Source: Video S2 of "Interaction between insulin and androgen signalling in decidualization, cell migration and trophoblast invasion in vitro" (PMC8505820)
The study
The authors take primary endometrial stromal cells from healthy volunteers, decidualize them in culture, and test how insulin and androgens, alone or together, affect the decidualized cells and their interaction with trophoblast cells.

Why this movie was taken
It is the insulin-alone condition of a co-culture invasion assay; companion movies show no added hormone, the androgen DHT, and insulin plus DHT. A confluent stromal cell layer was decidualized for 6 days with MPA and db-cAMP in the presence of 100 nM insulin. The medium was then changed, and one spheroid made from 3,000 HTR-8/SVneo cells (a first-trimester human trophoblast line) was placed on the layer. No decidualization agents or insulin were present during filming. Single panel, phase contrast, no fluorescent markers, IncuCyte S3 with 4x objective. The printed clock runs from 0 h to 24 h (1d 0h 0m), although the methods describe a 16 h assay; the frame interval is not stated. Scale bar 400 µm.

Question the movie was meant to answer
How, if at all, do the spheroid and the cell layer around it change over time when the layer was pre-treated with insulin?

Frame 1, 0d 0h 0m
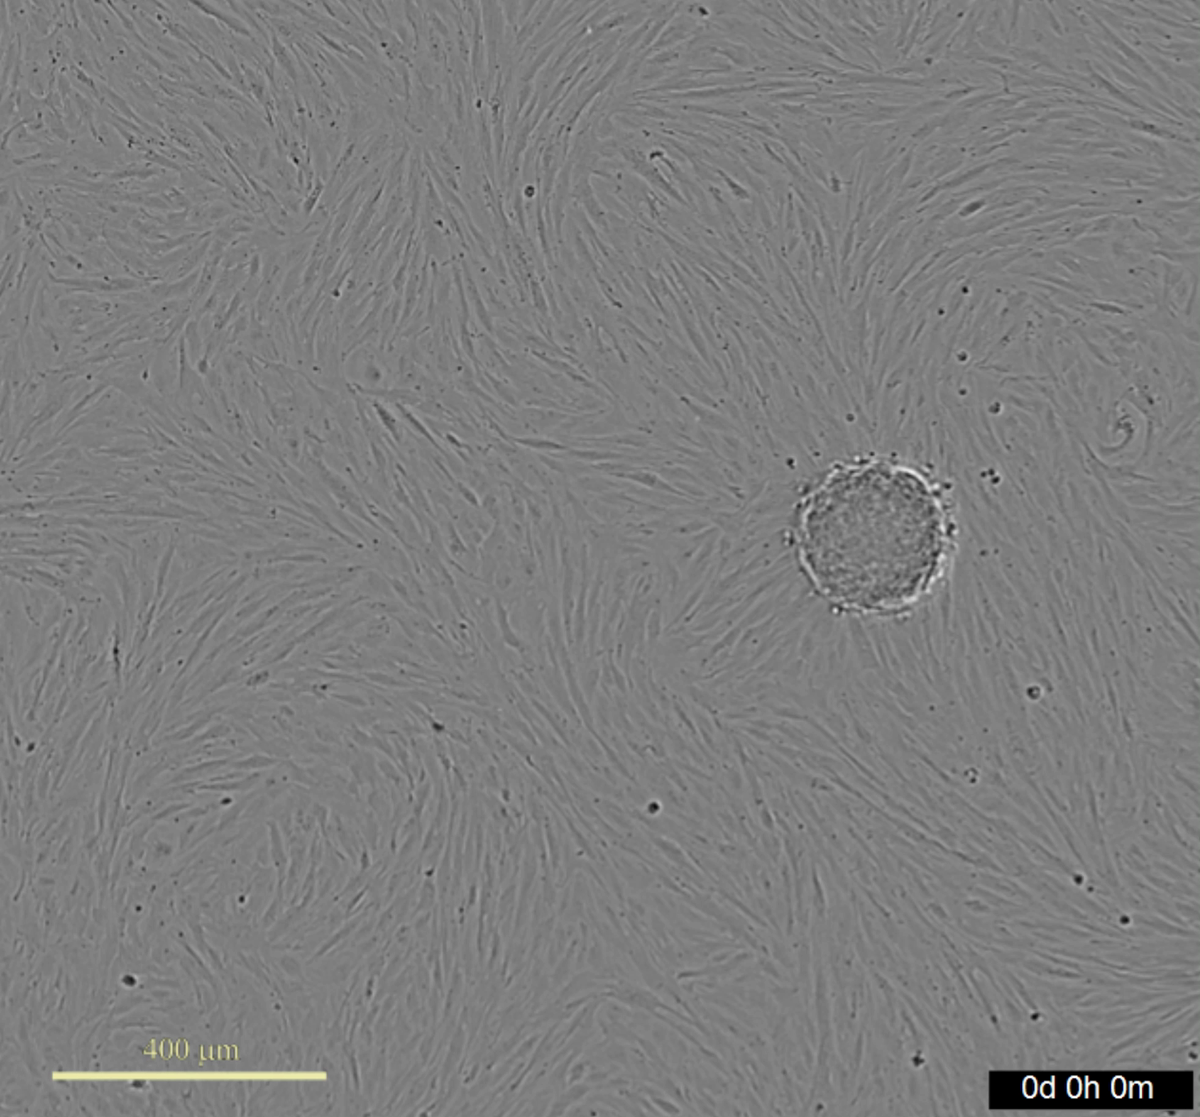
This co-culture models the moment after an embryo breaches the uterine lining, when trophoblast meets the stroma beneath. In the body, progesterone and cAMP signalling turn endometrial stromal fibroblasts into decidual cells, which become rounder and secretory, remodel their matrix, and both admit and restrain invading trophoblast. Decidual cells are also motile and invasive themselves (PMC3549986) and can move aside for, or around, an implanting embryo, so expansion of a spheroid here may depend on the layer as much as on trophoblast migration. In other cultures, insulin acting through PI3K drives FOXO1 out of the nucleus and lowers decidual products such as IGFBP1 (PMC5279782), so the test is whether a layer decidualized under insulin receives trophoblast differently. Insulin is now absent, so any effect should reflect the state it left behind.

At the start, the stromal cells form an unbroken sheet of long, thin cells packed in swirling parallel streams. They look fibroblast-like, but so do the cells of the companion layer that had no insulin, and insulin did not block the shape change of decidualization elsewhere (PMC5279782), so shape at this magnification says little about what insulin did. The HTR-8/SVneo cells remain a compact, nearly round spheroid about 230 µm across, held together by cell-cell adhesion, with a few small rounded cells or fragments at its rim. No trophoblast outgrowth or gap in the stroma is visible yet.

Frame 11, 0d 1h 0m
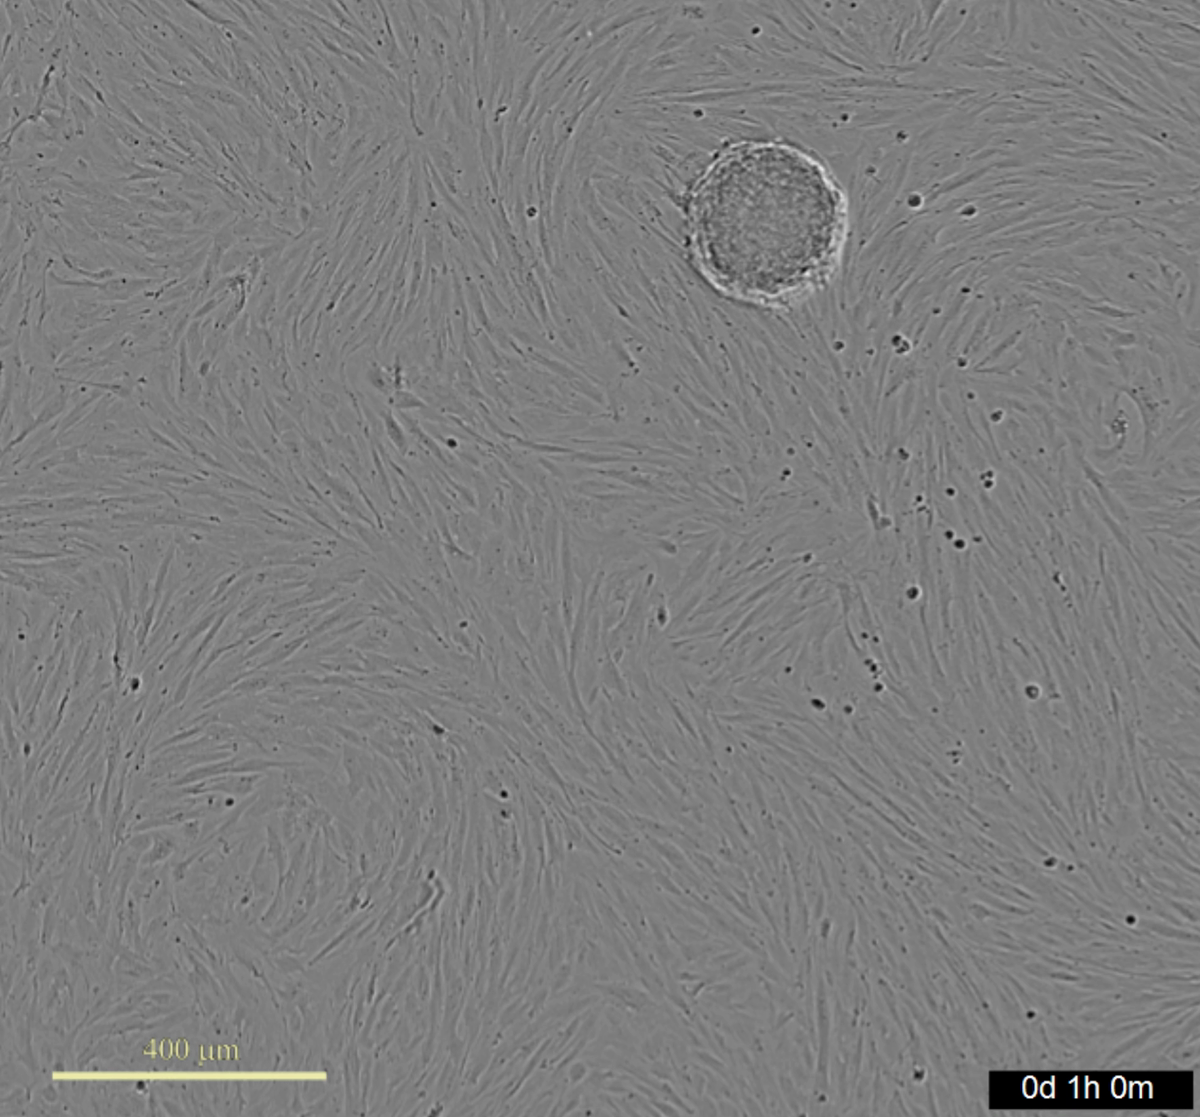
The trophoblast spheroid has not yet anchored to the stroma. It has shifted about 480 µm across the layer in an hour, while the stromal streams beneath keep essentially the same pattern. That is far faster than cells usually crawl, tens of micrometres per hour at most, so the spheroid was probably rolled or carried by medium currents or plate movement rather than migrating. Firm attachment needs integrins and other adhesion molecules to engage the stromal surface and its matrix, and any bonds formed by the first frame were too few or too weak to hold it.

The stroma the spheroid vacated is continuous, so no lasting breach was made there. Small rounded cells or fragments now lie scattered near that site, and fewer stud the spheroid's rim, so some were probably shed from it. The spheroid itself stays compact and similar in size, with no outgrowth. Weak early adhesion cannot be blamed on insulin pre-treatment from this movie alone.

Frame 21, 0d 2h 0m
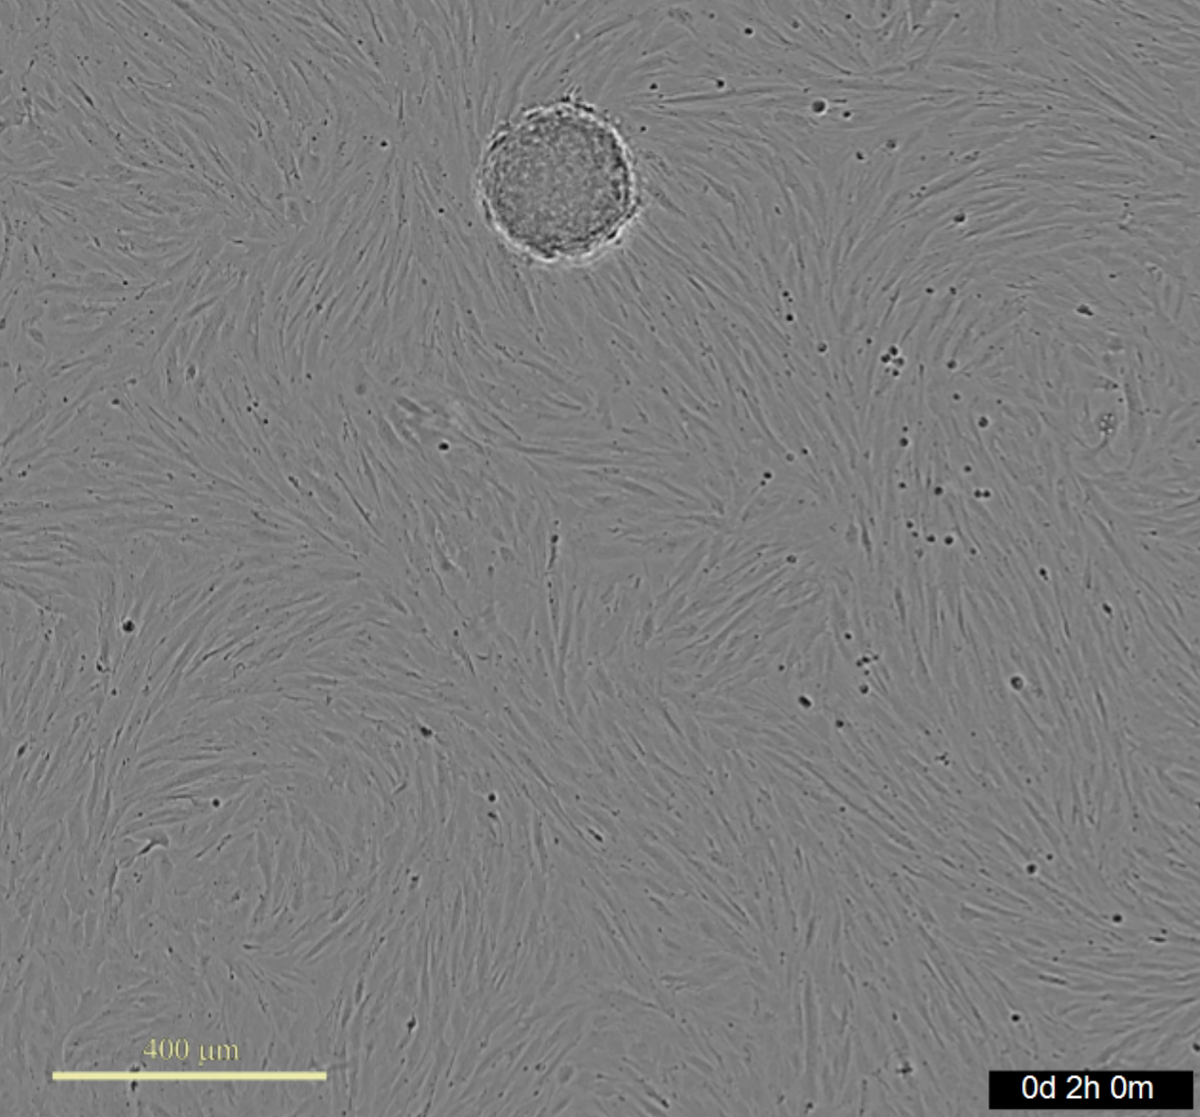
The trophoblast spheroid is still not anchored: it has moved another 290 µm or so relative to the stroma, in a different direction from before. That is slower than the first hour but still too fast for crawling, so it was probably rolled or carried again. Many of the scattered small rounded cells and fragments, including a little cluster, stay roughly in place. The disturbance therefore did not sweep everything along. A ball standing tall above the sheet would feel more drag, and perhaps touches the stroma over too small an area for its adhesion bonds to resist it.

The spheroid remains about 230 µm across and sends out no protrusions, so its cell-cell cohesion still dominates over spreading. The stroma it left is again continuous, with no gap or track. Elsewhere the streams persist, with only small local changes in cell outline, so the layer shows no organised response to the spheroid's passing contact.

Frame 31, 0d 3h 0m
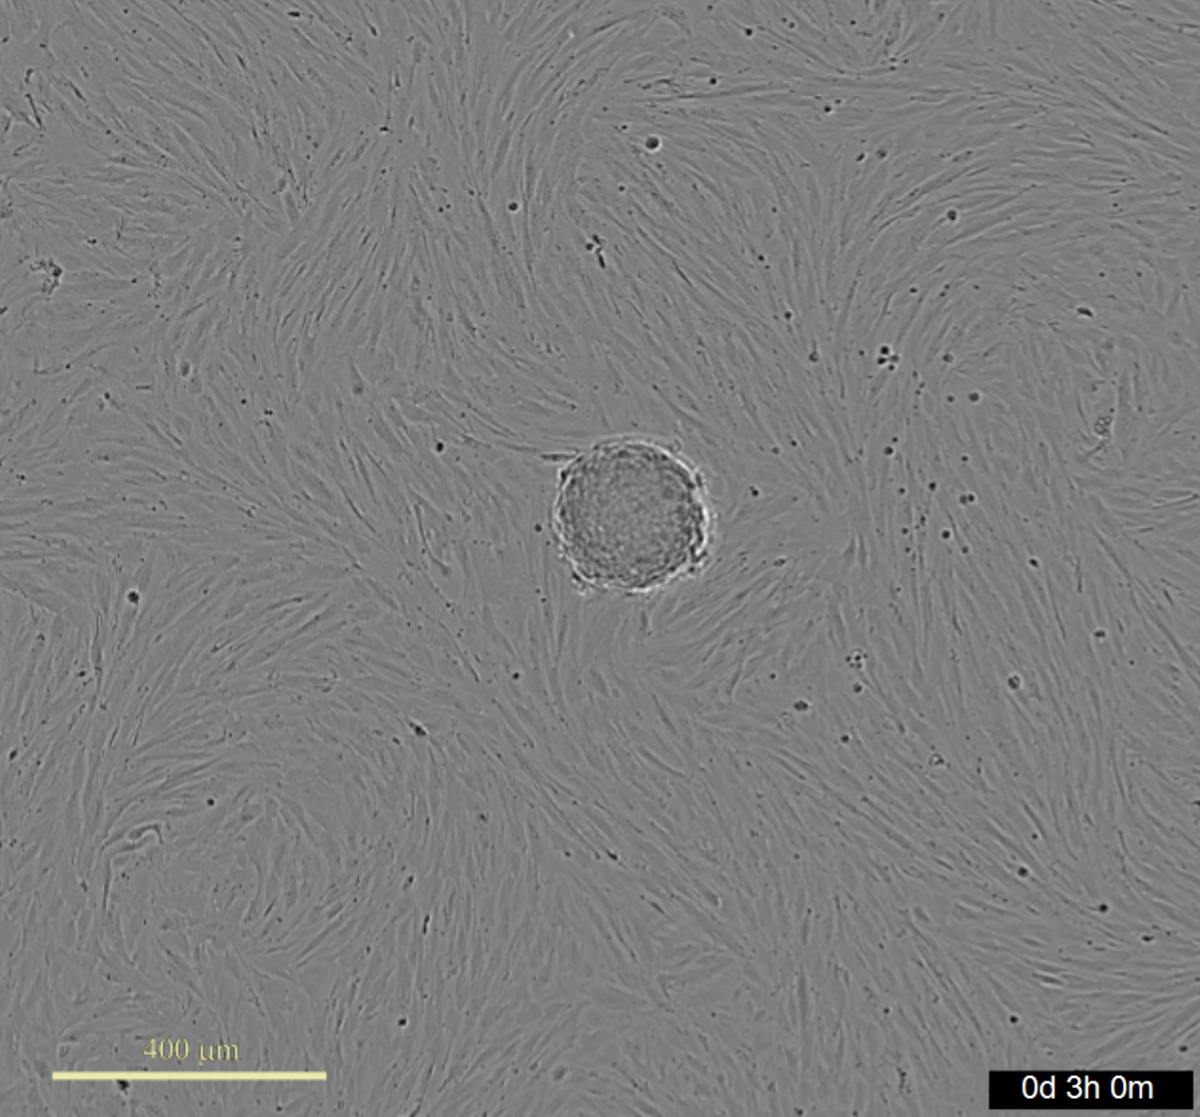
The trophoblast spheroid still has no lasting hold on the stroma. It has travelled about 500 µm in this hour, further than in the last and partly back the way it came, so the movement is not steadily slowing as bonds build up. The changing direction fits passive rolling or carriage better than migration along a stromal cue, and the stromal streams it crossed keep their alignment.

Where the spheroid had rested, the stroma is unbroken, but a small cluster of dark cells or fragments now lies there. These were probably shed from the spheroid's surface or had been hidden beneath it. The spheroid itself is unchanged in size, with small rounded cells at an uneven rim. A short dark spindle touches its edge, but it could be a stromal cell or debris rather than a trophoblast protrusion, and only its persistence in one place would suggest attachment. Invasion has not visibly begun.

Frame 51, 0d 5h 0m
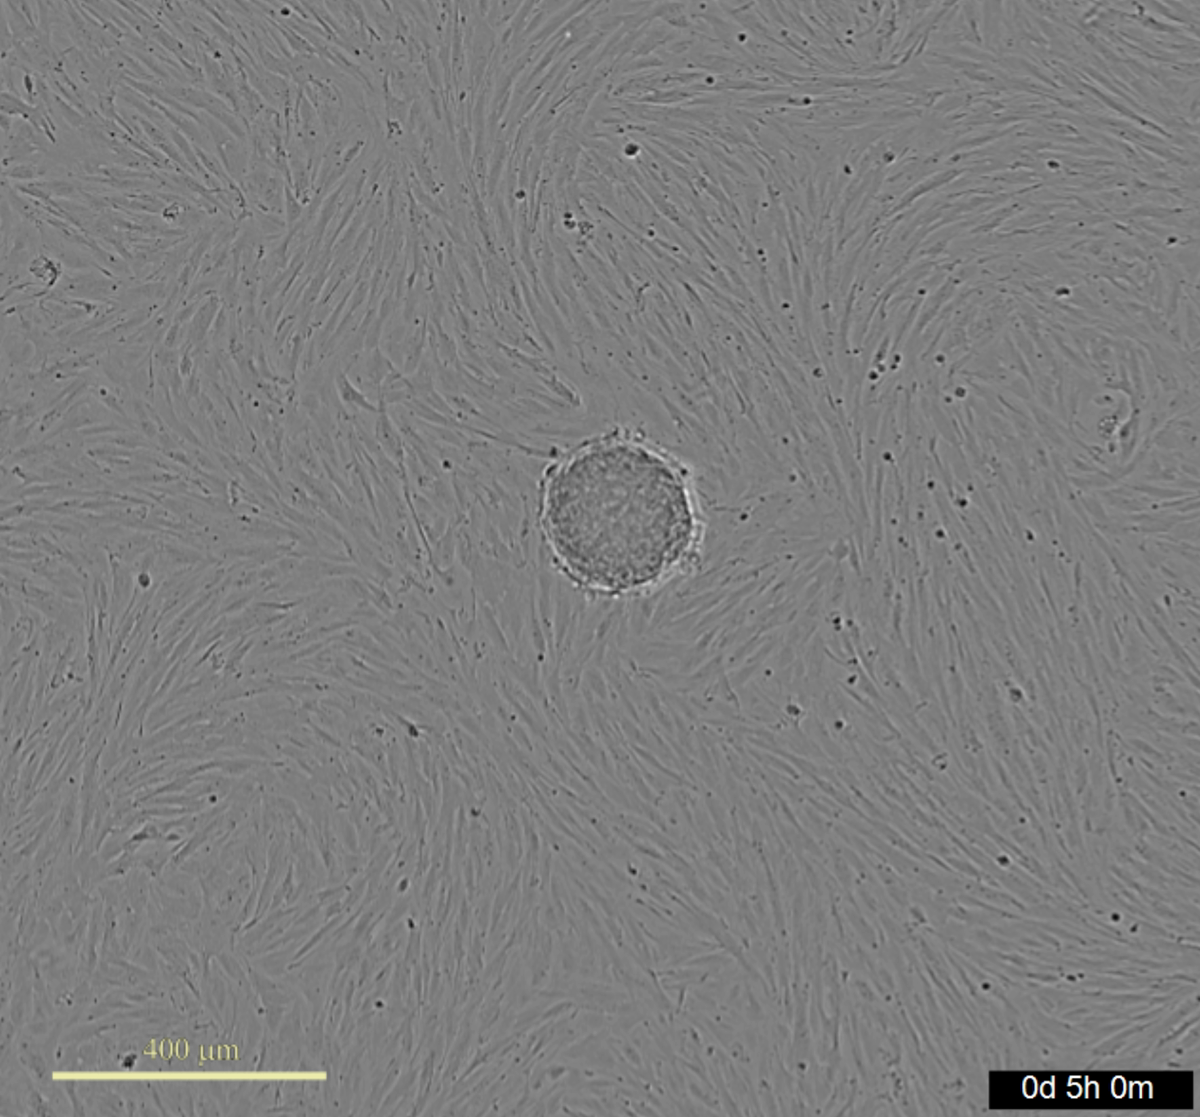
The trophoblast spheroid has now settled on the stroma: relative to the stromal streams it shifted only about 10 µm in two hours, after hundreds of micrometres per hour before. The simplest reading is that adhesion bonds, probably integrins engaging stromal matrix, have become strong enough to hold it. A calmer medium could also explain the pause, so only continued residence or spreading will separate the two.

Attachment has not become invasion. The spheroid remains round and about 230–235 µm across, and its rim is beaded with small rounded cells, without a spreading skirt. The dark spindle noted at its edge persisted at 4 h but has given way to a rounded dark spot by 5 h. A fine spike on the opposite side also appeared by 4 h and is now indistinct; such contacts could be exploratory protrusions or stromal processes.

Away from it, a tight cluster of four rounded cells or fragments has loosened, while the stromal sheet stays continuous, with no visible clearing around the spheroid.

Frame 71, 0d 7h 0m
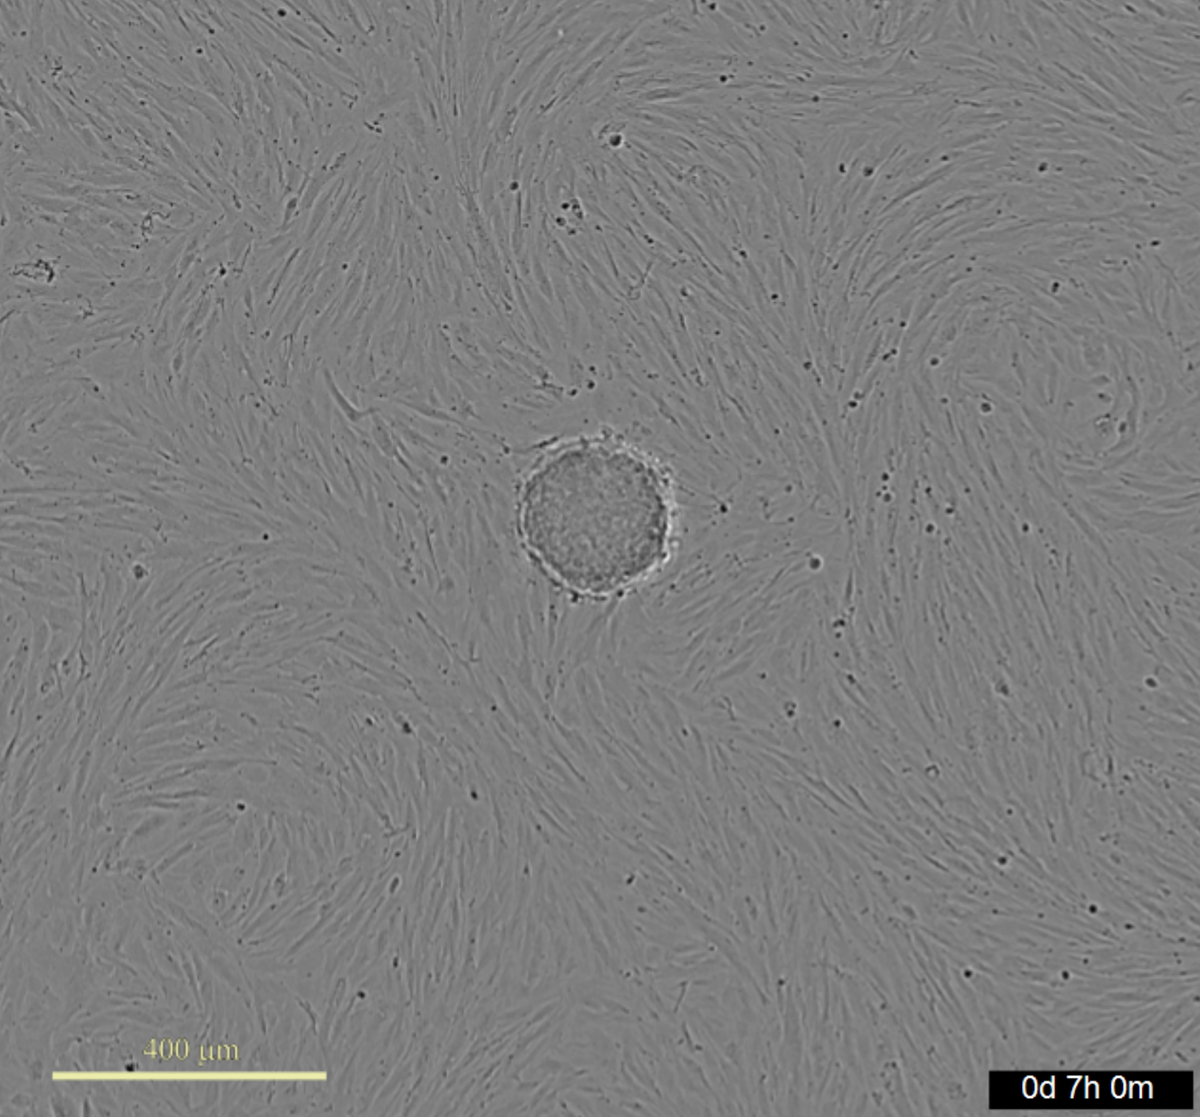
The trophoblast spheroid now moves like something gripping the stroma: relative to the surrounding streams it crept only about 20–25 µm over two hours, a pace that cell crawling or traction could produce. Continued residence strengthens the case for adhesion made at 5 h, though a slow passive roll is not excluded. A small dark body beside the spheroid shifted by a similar amount in roughly the same direction, with fine lines between it and the rim. This may mean that actomyosin tension is coupling the spheroid to nearby stroma, but the wider layer did not move with them.

Bonding still precedes invasion. The spheroid remains round and about 230 µm across, without a spreading skirt or cleared stroma. A few dark rounded cells or fragments appeared just outside its rim by 6 h and lie some 35 µm further out at 7 h. They moved more than the spheroid did, so they are probably loose: shed trophoblast or dying cells rather than outgrowth.

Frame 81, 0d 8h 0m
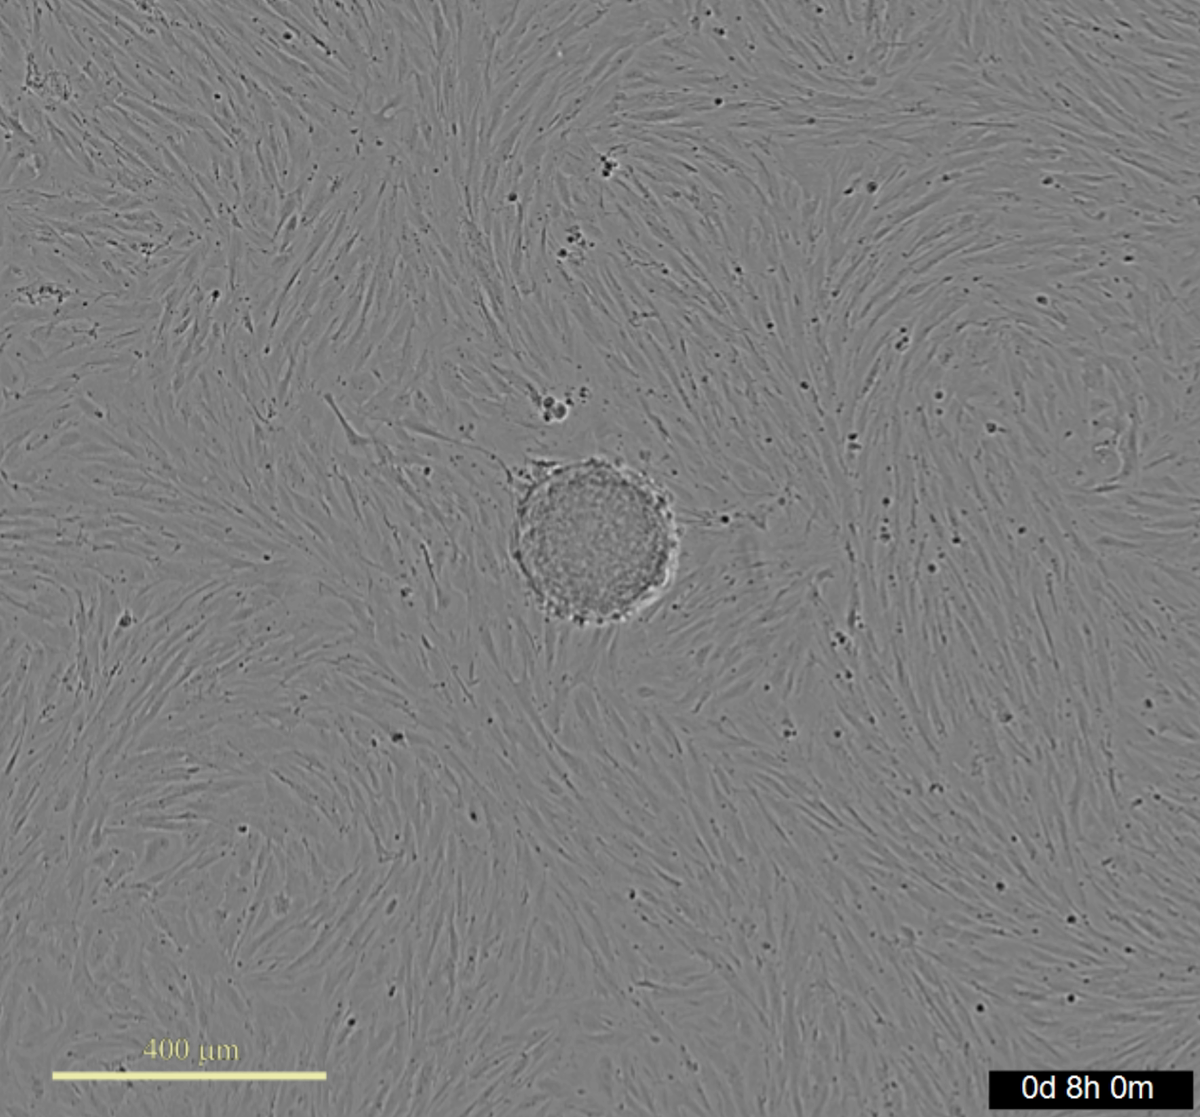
The trophoblast spheroid keeps its place on the stroma: measured against the stromal streams, it moves less than about 10 µm this hour, which further strengthens the case for adhesion. Its rim may be starting to flatten: the phase halo has thinned on one side and the width has edged from about 230 to 240 µm. A small focus change could produce the same effect.

Contacts at the edge are now clearer. On one shoulder, dark angular cells fill a small wedge against the rim, and a long thin process, probably stromal, runs up to it. On the opposite side, the fine lines now lead through the persistent dark body to a branched cell beyond. Tension between spheroid and stroma, or trophoblast processes reaching out, could explain this alignment.

Just outside the spheroid, phase-bright rounded bodies have appeared among the earlier fragments, perhaps a dying, blebbing cell or settled shed cells. The stroma remains continuous, so invasion is still not evident.

